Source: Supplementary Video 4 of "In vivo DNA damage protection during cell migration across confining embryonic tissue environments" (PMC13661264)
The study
The authors film neural crest cells in living, anaesthetised zebrafish embryos at several positions from head to tail, where the surrounding tissues differ, and follow cell and nucleus shape over time.

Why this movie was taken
It is the posterior trunk example (somites 27-33) in a set that also covers cranial, anterior trunk and mid trunk regions. The embryo carries the sox10:mG reporter, with no mutation or perturbation stated, and is filmed from 23 h post fertilization. The reporter labels neural crest membranes (magenta) and nuclei (grey); injected fluorescent dextran labels extracellular space (cyan). Left panel: overlay; right panel: nuclei alone. Both are maximum projections of confocal stacks, anterior left, dorsal up. The premigratory region is dorsal; the migratory region lies under the somite. A title card comes first. The clock is hh:mm:ss and reads 05:57:00 in the last frame; stacks in these experiments were usually taken every 3 min. Scale bar 10 µm.

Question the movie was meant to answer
How do posterior trunk neural crest cells move between the premigratory and migratory regions, and what, if anything, happens to the shape of their nuclei?

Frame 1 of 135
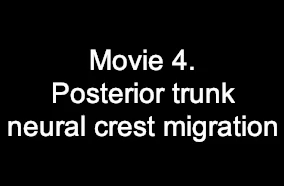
Neural crest cells arise at the dorsal edge of the neural tube, lose their epithelial attachments and migrate out to form neurons, glia and pigment cells. In the zebrafish trunk, other work shows them leaving this premigratory zone and moving ventrally in narrow streams between the somite and the neural tube, typically with a leader cell ahead of followers. Actin-driven protrusions explore the path and actomyosin contraction brings the cell body along. The nucleus, the largest and stiffest organelle, must follow, so a gap narrower than the nucleus should squeeze it, with lamins and chromatin resisting.

The experiment probes that fit between cell and space at somites 27-33. Here development runs later than further forward, so somites, matrix and gaps are probably less mature and may confine cells differently. The sox10:mG reporter outlines crest membranes and marks their nuclei, while dextran fills the extracellular space and so shows how much room lies between tissues. A nucleus that elongates or indents on entering the region under the somite would suggest confinement; one that keeps its shape would suggest a looser or more yielding path.

This opening frame is only the title card, so it shows no cells, and their starting state from 23 hours post fertilization cannot yet be judged.

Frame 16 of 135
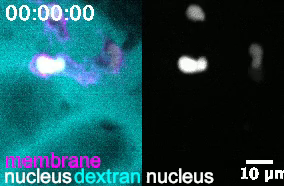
Crest cells are still dorsal at the start of filming: three main nuclei lie in the upper half of the field, and none is clearly visible below, where the path under the somite should run. The cells are already polarizing, though. Membrane reporter outlines a broad process between the brightest cell and its posterior neighbour, probably a protrusion probing the space, although its owner is unclear where the two cells meet.

Their nuclei already differ in shape. The most dorsal is compact and about 7 µm across, whereas the brightest is about 11 µm long, with a large anterior lobe joined through a waist to a smaller posterior one. The posterior nucleus is narrow and bent. Such waists could mean the nucleus is being squeezed through a tight gap or pulled by the cytoskeleton, even before ventral migration. Two overlapping nuclei or a recent division could look similar in projection. Dextran signal is diffuse here, so it does not resolve a gap at the waist.

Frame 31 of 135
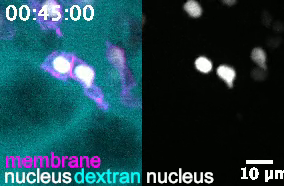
The brightest crest cell has divided, and its posterior daughter is already turning toward the ventral path. By 9 minutes its two-lobed nucleus had become a single round body, so the earlier waist was a reversible deformation of one nucleus, not two overlapping nuclei or a finished division. Its outline then roughened as chromosomes probably condensed; they lined up in a bright plate at 24 minutes and had split into two masses by 27, and by 30 minutes membrane pinched between them. Spindle microtubules would pull the chromosomes apart and an actomyosin ring would split the cell.

The sister nuclei then became rounder and fuller, as expected when chromatin decondenses and the envelope re-forms, while the cells stayed in contact along a straight membrane. The posterior sister extends a ventral-posterior process, and its nucleus sends a narrow tip into the base. Cytoskeletal pulling or local squeezing could explain this; so soon after division, the soft new nucleus probably deforms easily. The fainter posterior neighbour also extended a ventral process, but its nucleus remains dorsal.

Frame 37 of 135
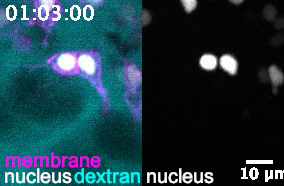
The posterior sister tried to move its nucleus ventrally, then gave up ground while keeping a process in the path. By 51 minutes its nucleus had stretched into a rod about 11 µm long and 4 µm wide, with a transient waist, while its spherical sister stayed put. The contact between the sisters narrowed to a bridge but held. From 54 minutes the nucleus drew back dorsally, and by 63 minutes it was a short oval beside its sister again, with a thin process still pointing ventrally.

The deformation is therefore reversible within minutes. The process follows a dextran-bright band between darker tissue blocks, possibly a somite border, so a tight entrance may squeeze the nucleus while actomyosin pulls it forward; the dextran does not resolve a gap narrower than the nucleus, and pulling along the process could stretch it without one. Retained adhesion to the sister or weak ventral traction could explain the recoil; the movie cannot separate them. The fainter posterior neighbour's nucleus also thinned, moved about 6 µm ventrally by 60 minutes and now has a narrow ventral tip. Up to half of its posterior shift is shared by the surrounding tissue, which is drifting posteriorly.

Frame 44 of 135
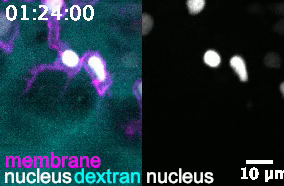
The posterior sister is still switching direction rather than committing to the ventral path. Its nucleus stretched ventrally again at 69 minutes, but by 75 minutes it was back beside its sister as the cell put out a dorsal-posterior process. At 78 minutes the nucleus elongated toward that process; by 84 minutes it had swung ventrally, tapered and about 10 µm long. Because the nucleus lengthens toward whichever side protrudes, cytoskeletal pulling probably shapes it at least as much as a tight ventral entrance.

The fainter posterior neighbour got further: its nucleus sent a stem roughly 2-3 µm wide ventrally, bent into an L at 69 minutes, and by 75 minutes lay about 9 µm more ventral than at 63. This is as expected if the nucleus threads through a narrow segment, but it was by then leaving the field, so whether it recovered its shape cannot be judged.

The anterior sister's nucleus stays nearly round while its processes lengthen and branch over the dark tissue block, so protrusion alone need not deform a nucleus. A more dorsal cell's process touches it, withdraws by 81 minutes, then reaches it again.

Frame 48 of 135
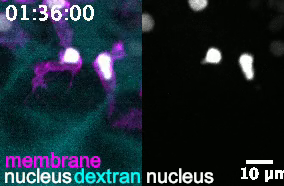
The posterior sister is now separating from its sibling, but competing protrusions still leave its nucleus dorsal. The nucleus advanced about 2 µm ventrally by 87 minutes, pinched into a dumbbell, while the contact between the sisters thinned; by 96 minutes a gap of several micrometres lay between the cell bodies. Losing that contact did not release the nucleus: as a dorsal-posterior process grew from 90 minutes and ended in a bulb, the nucleus drew back dorsally with a broad dorsal end and a tapered ventral end. Over the same time the ventral process thinned and reached roughly 14 µm beyond it. Adhesion to the sister is therefore unlikely to be the only cause of recoil; opposing traction from the two processes, or resistance at the entrance, is more plausible.

The anterior sister's nucleus is no longer simply round. It broadened briefly at 90 minutes, then formed a thin beak toward its thickening anterior process by 96 minutes, probably from local cytoskeletal pulling, while its ventral branch shortened.

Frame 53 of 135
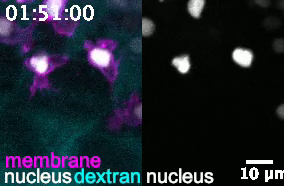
The anterior sister has moved its nucleus about 11 µm anteriorly along its existing process, mostly between 96 and 105 minutes. The thin beak swelled into a small front lobe at 99 minutes; by 102 minutes most of the chromatin lay in front of a waist, with a tapering remnant behind, and by 108 minutes the nucleus was compact again. The nucleus therefore flows through a narrow cell segment, probably driven by rear contraction or front pulling, and it does so along the dorsal border of the dark tissue block, before any ventral entry. The cell now extends a branched ventral process from its new position.

The posterior sister has lost its long, thin ventral process, leaving a short wedge, while its dorsal protrusions have broadened. Its nucleus rounded from about 10 to 7 µm, consistent with released opposing tension.

The dorsal cell's process withdrew after 102 minutes, perhaps through contact-induced retraction. A faint nucleus, probably that of the posterior neighbour, reappears far ventrally.

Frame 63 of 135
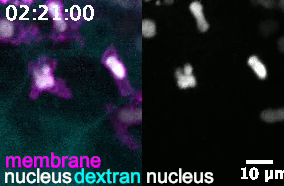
Both sisters are now moving nuclei into their ventral processes. In the posterior sister, the dorsal protrusions shrank as the ventral process lengthened, and by 126 minutes the nucleus had become a rod about 9-10 µm long and 4 µm wide, roughly 4 µm further ventral. It has since held its shape and gained little ventral ground, so forward traction seems to have won but resistance ahead may persist.

The anterior sister's nucleus first sent a lobe dorsal-posteriorly at 120 minutes, became oval, then between 135 and 141 minutes shifted about 4 µm ventrally, as a broad mass trailed by smaller dorsal lobes. Uneven pulling or squeezing probably causes this; fragmentation cannot yet be excluded. A dorsal cell's process had touched this cell before withdrawing, so contact repulsion may have helped: in other work, protrusions of zebrafish trunk crest cells collapse on contact (PMC4893160).

That dorsal cell's own nucleus narrowed into a dumbbell about 11 µm long along its process. The far ventral nucleus was already elongated along the anterior-posterior axis, about 10 by 5 µm, when it came fully into view at 123 minutes, so nuclei are also deformed beyond the premigratory zone.

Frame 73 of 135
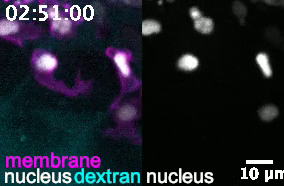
The anterior sister's nucleus has reversed out of its ventral process even as that process keeps growing. From 141 to 156 minutes, most of the chromatin sat ventrally while thin dorsal lobes changed shape. By 162 minutes the larger lobe lay dorsal to a waist, and by 171 minutes the nucleus was one smooth oval about 6 µm further dorsal. The lobes rejoining into one body argues against fragmentation. The process now curves roughly 18 µm posteriorly over the dark tissue block, so protrusion alone evidently does not bring the nucleus along; rear anchorage or rear-directed tension probably won. Contact repulsion looks less likely, since the nucleus moved back toward the dorsal cell.

That cell's nucleus instead moves ventrally through a waist: its lower lobe swelled to about 7 µm from 162 minutes, leaving a small dorsal remnant. The posterior sister's nucleus remains a stalled rod, although its ventral process widens and branches toward the far ventral cell, whose nucleus has relaxed from elongated to nearly round.

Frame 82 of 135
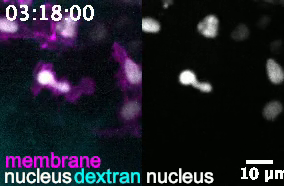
The anterior sister has taken its nucleus ventrally through a waist and is now threading it into the process it had extended without it. A bud emerged ventrally at 177 minutes, the chromatin was split almost evenly across the waist at 180, and by 183 the dorsal lobe had emptied, leaving nucleus-free membrane behind and the main mass about 6 µm further ventral. The nucleus necked at nearly the same level at 138 minutes, and the cell itself is narrow there, so a local constriction is plausible. A separate lobe then pushed posteriorly along the curved process on a stem 2-3 µm wide. By 198 minutes the nucleus spans about 13 µm, with roughly two thirds of its area still in the round rear lobe, so it could recoil. The process tip barely moved, so the nucleus is catching up with it, probably through front pulling, rear contraction or both.

The posterior sister's stalled rod has been released: its ventral end broadened from about 186 minutes, and the nucleus, now a teardrop about 6 µm wide at the edge of view, moved about 4 µm ventrally and 4 µm posteriorly. This resembles recovery beyond a constriction; its dimming could reflect spreading or greater depth.

The dorsal cell's small remnant lobe has merged into a compact, notched nucleus, so that waist also reversed.

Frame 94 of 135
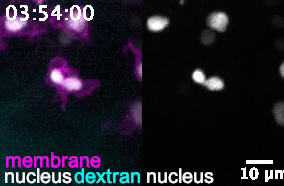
The anterior sister's nucleus is caught midway, its chromatin passing back and forth through the waist instead of completing the transit. The front lobe swelled as the rear shrank to about 4 µm by 216 minutes, the rear refilled by 222-228 minutes, and by 234 minutes the front was the larger again. The stem has become a short, sharp waist, so a local constriction, from surrounding tissue or a cortical ring, fits better than simple stretching. The nucleus shifted about 5 µm posteriorly in all, but some 3 µm of this is shared by the surrounding tissue, so it is probably tissue growth or drift rather than migration.

The cell has meanwhile put out a rounded dorsal bulge at its rear from about 216 minutes and a thin ventral process by 228 minutes, while its leading process shortened. The bulge could be a bleb from contractile pressure, though it lasts long for one; competing protrusions may be stalling transit.

The dorsal cell's nucleus, now free of its waist, has become rounder. A faint, possibly deeper nucleus has moved about 12 µm anteriorly beneath it, against the drift.

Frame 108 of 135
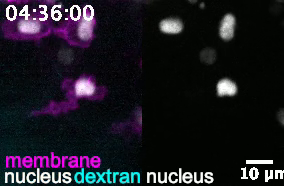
The anterior sister has finally brought its whole nucleus through the waist. The rear lobe emptied to a bud about 2-3 µm across by 240 minutes and merged into the front mass by 249; by 276 minutes the nucleus was compact, about 7 µm wide with a ventral notch. Rapid emptying after prolonged shuttling suggests that front-directed forces won or the constriction relaxed. Roughly half or more of its posterior shift is shared drift.

The cell has not committed to that direction, however: its leading process shortened slightly while a new process grew anterior-ventrally, its tip almost 20 µm from the nucleus. The dorsal bulge became irregular and shrank but persisted, making my bleb suggestion less likely than an ordinary protrusion.

The faint nucleus moved about 5 µm ventrally relative to its neighbours, mostly between 243 and 249 minutes, with only a shallow notch at 246 and no narrow waist, perhaps along a roomier path. The dorsal cell's nucleus meanwhile became a dorsoventral rod about 10 by 6 µm without advancing appreciably, probably under cytoskeletal or neighbour-imposed stress.

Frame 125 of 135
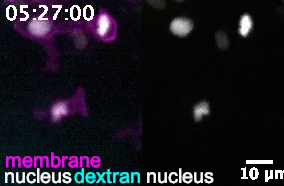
The anterior sister has now drawn its nucleus into the anterior-ventral process it built first, about 13 µm along, against the posterior drift. A bud appeared at 285 minutes and became a ventral lobe on a narrow stem by 294. Its front then turned anteriorly along the process, and by 318 minutes the whole nucleus was a lobed bar about 12 µm long and 3-4 µm wide. By 327 minutes it was compact and notched again. The cell's rear lagged as a nucleus-free wedge, so front pulling probably contributed, with rear contraction also possible.

The dorsal cell's nucleus passed posteriorly through a waist at 294-303 minutes, rounded by 309, then entered mitosis: chromatin formed a clumped ring at 318 and a bright plate by 327, probably metaphase, inside a rounded cell. The sequence echoes the earlier division: a strongly deformed nucleus rounds before chromosomes condense.

Its anterior neighbour has extended a ventral process roughly 11 µm beyond its body, while its nucleus stays dorsal and rounder. The faint nucleus moved about 6 µm dorsally after 318 minutes, reversing its earlier ventral advance.

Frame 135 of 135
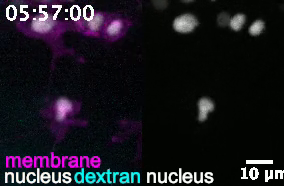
The dorsal cell has completed mitosis: its chromosome plate tilted by 333 minutes and split into two compact masses by 336, with membrane closing around each daughter. The separation, faster than most nuclear transits here, reflects spindle pulling. The daughter nuclei then dimmed and filled out into ovals, consistent with chromatin decondensation, while both stayed dorsal.

The anterior sister has redirected again. Its dorsal-posterior wedge retracted as a ventral process grew from about 336 minutes, and its notched nucleus first rounded, leaving a short ventral tip, then regrew a ventral lobe about 3-4 µm wide. The nucleus has not advanced ventrally, so this is another probe toward a protrusion, not a transit.

The anterior neighbour's ventral process broadened into an arch touching the dividing pair, then opened into thin branches; its large nucleus stayed dorsal. The faint nucleus continued dorsally, became briefly two-lobed at 330-333 minutes, then rounded, so it too deforms reversibly.

Across the movie, posterior trunk nuclei deform repeatedly and reversibly in both regions, often toward protrusions. Local confinement probably contributes, but the dextran, diffuse and by now about a tenth of its starting brightness, cannot establish how much.

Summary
Neural crest cells extend processes to explore their path, then must bring the nucleus after them, probably by actomyosin contraction and front pulling. Here the two steps were loosely coupled. A dorsal cell with a two-lobed nucleus rounded by 9 minutes and divided at about 27-30. Its posterior daughter advanced and withdrew its nucleus repeatedly from 51 to 96 minutes, stalled as a rod from about 126, and moved further ventrally from about 186 as it left the view. The anterior daughter moved its nucleus anteriorly at 96-105 minutes, advanced and reversed between 135 and 171, crossed ventrally through a waist at 177-183, then shuttled chromatin through a second waist until full transit at 249. By 318-327 minutes it had drawn the nucleus into another process. It ended roughly 15-17 µm ventral of its 63-minute position, still probing. The tissue drifted posteriorly by roughly 25 µm over the movie, so much of the cells' posterior movement is not migration. The fainter posterior neighbour had passed ventrally by 75 minutes. A dorsal cell divided at about 336 minutes, leaving both daughters dorsal.

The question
The movie answers this partly. Cells move by extending and retracting competing processes, with the nucleus following late, reversing or stalling, so progress is intermittent. Nuclei do change shape strongly: they become rods, dumbbells and lobed masses, then recover. Frame 63 shows a rod and a lobed nucleus, frame 94 shows two lobes joined by a sharp waist, and frame 135 shows a lobe directed toward a ventral process. Frame 37 shows compact nuclei after an earlier stretch. Deformation occurs in dorsal cells and further ventrally. The study's mid-trunk movie shows similar stretched and lobed nuclei below the premigratory region. The cause remains unresolved here: dextran is diffuse and fades, the boundary between regions is not clearly outlined, and few cells were followed.

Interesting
First, chromatin shuttled back and forth through a waist for about 50 minutes (198-249) before transit. At an earlier site the same nucleus necked at nearly one level, both when it started down at 138 minutes and when it crossed at 177-183. Competing forces or a fluctuating constriction could explain both. I am confident of the shuttling, not the cause. Myosin and lamin reporters, local laser cuts and better-resolved extracellular space would help.

Second, a growing process did not guarantee nuclear advance: the anterior sister's nucleus retreated at 156-171 minutes while its process lengthened. This suggests separately controlled protrusion and nuclear pulling. I am fairly confident of the uncoupling. Mosaic disruption of nucleus-cytoskeleton linkers, or local activation of Rac or RhoA, could test it.

Third, two deformed nuclei rounded before dividing, and the first pair of sisters then took different routes. Rounding may simply be normal mitotic entry, and divergence may reflect position or fate. Other work on zebrafish trunk crest finds that most followers divide before migrating, whereas leaders arise from an asymmetric division and usually divide on the way (PMC9129880); this movie does not show which identity these cells had. With two divisions, confidence in any link is low. Tracking many lineages with a cell-cycle reporter, and blocking division, could test whether division resets migration.

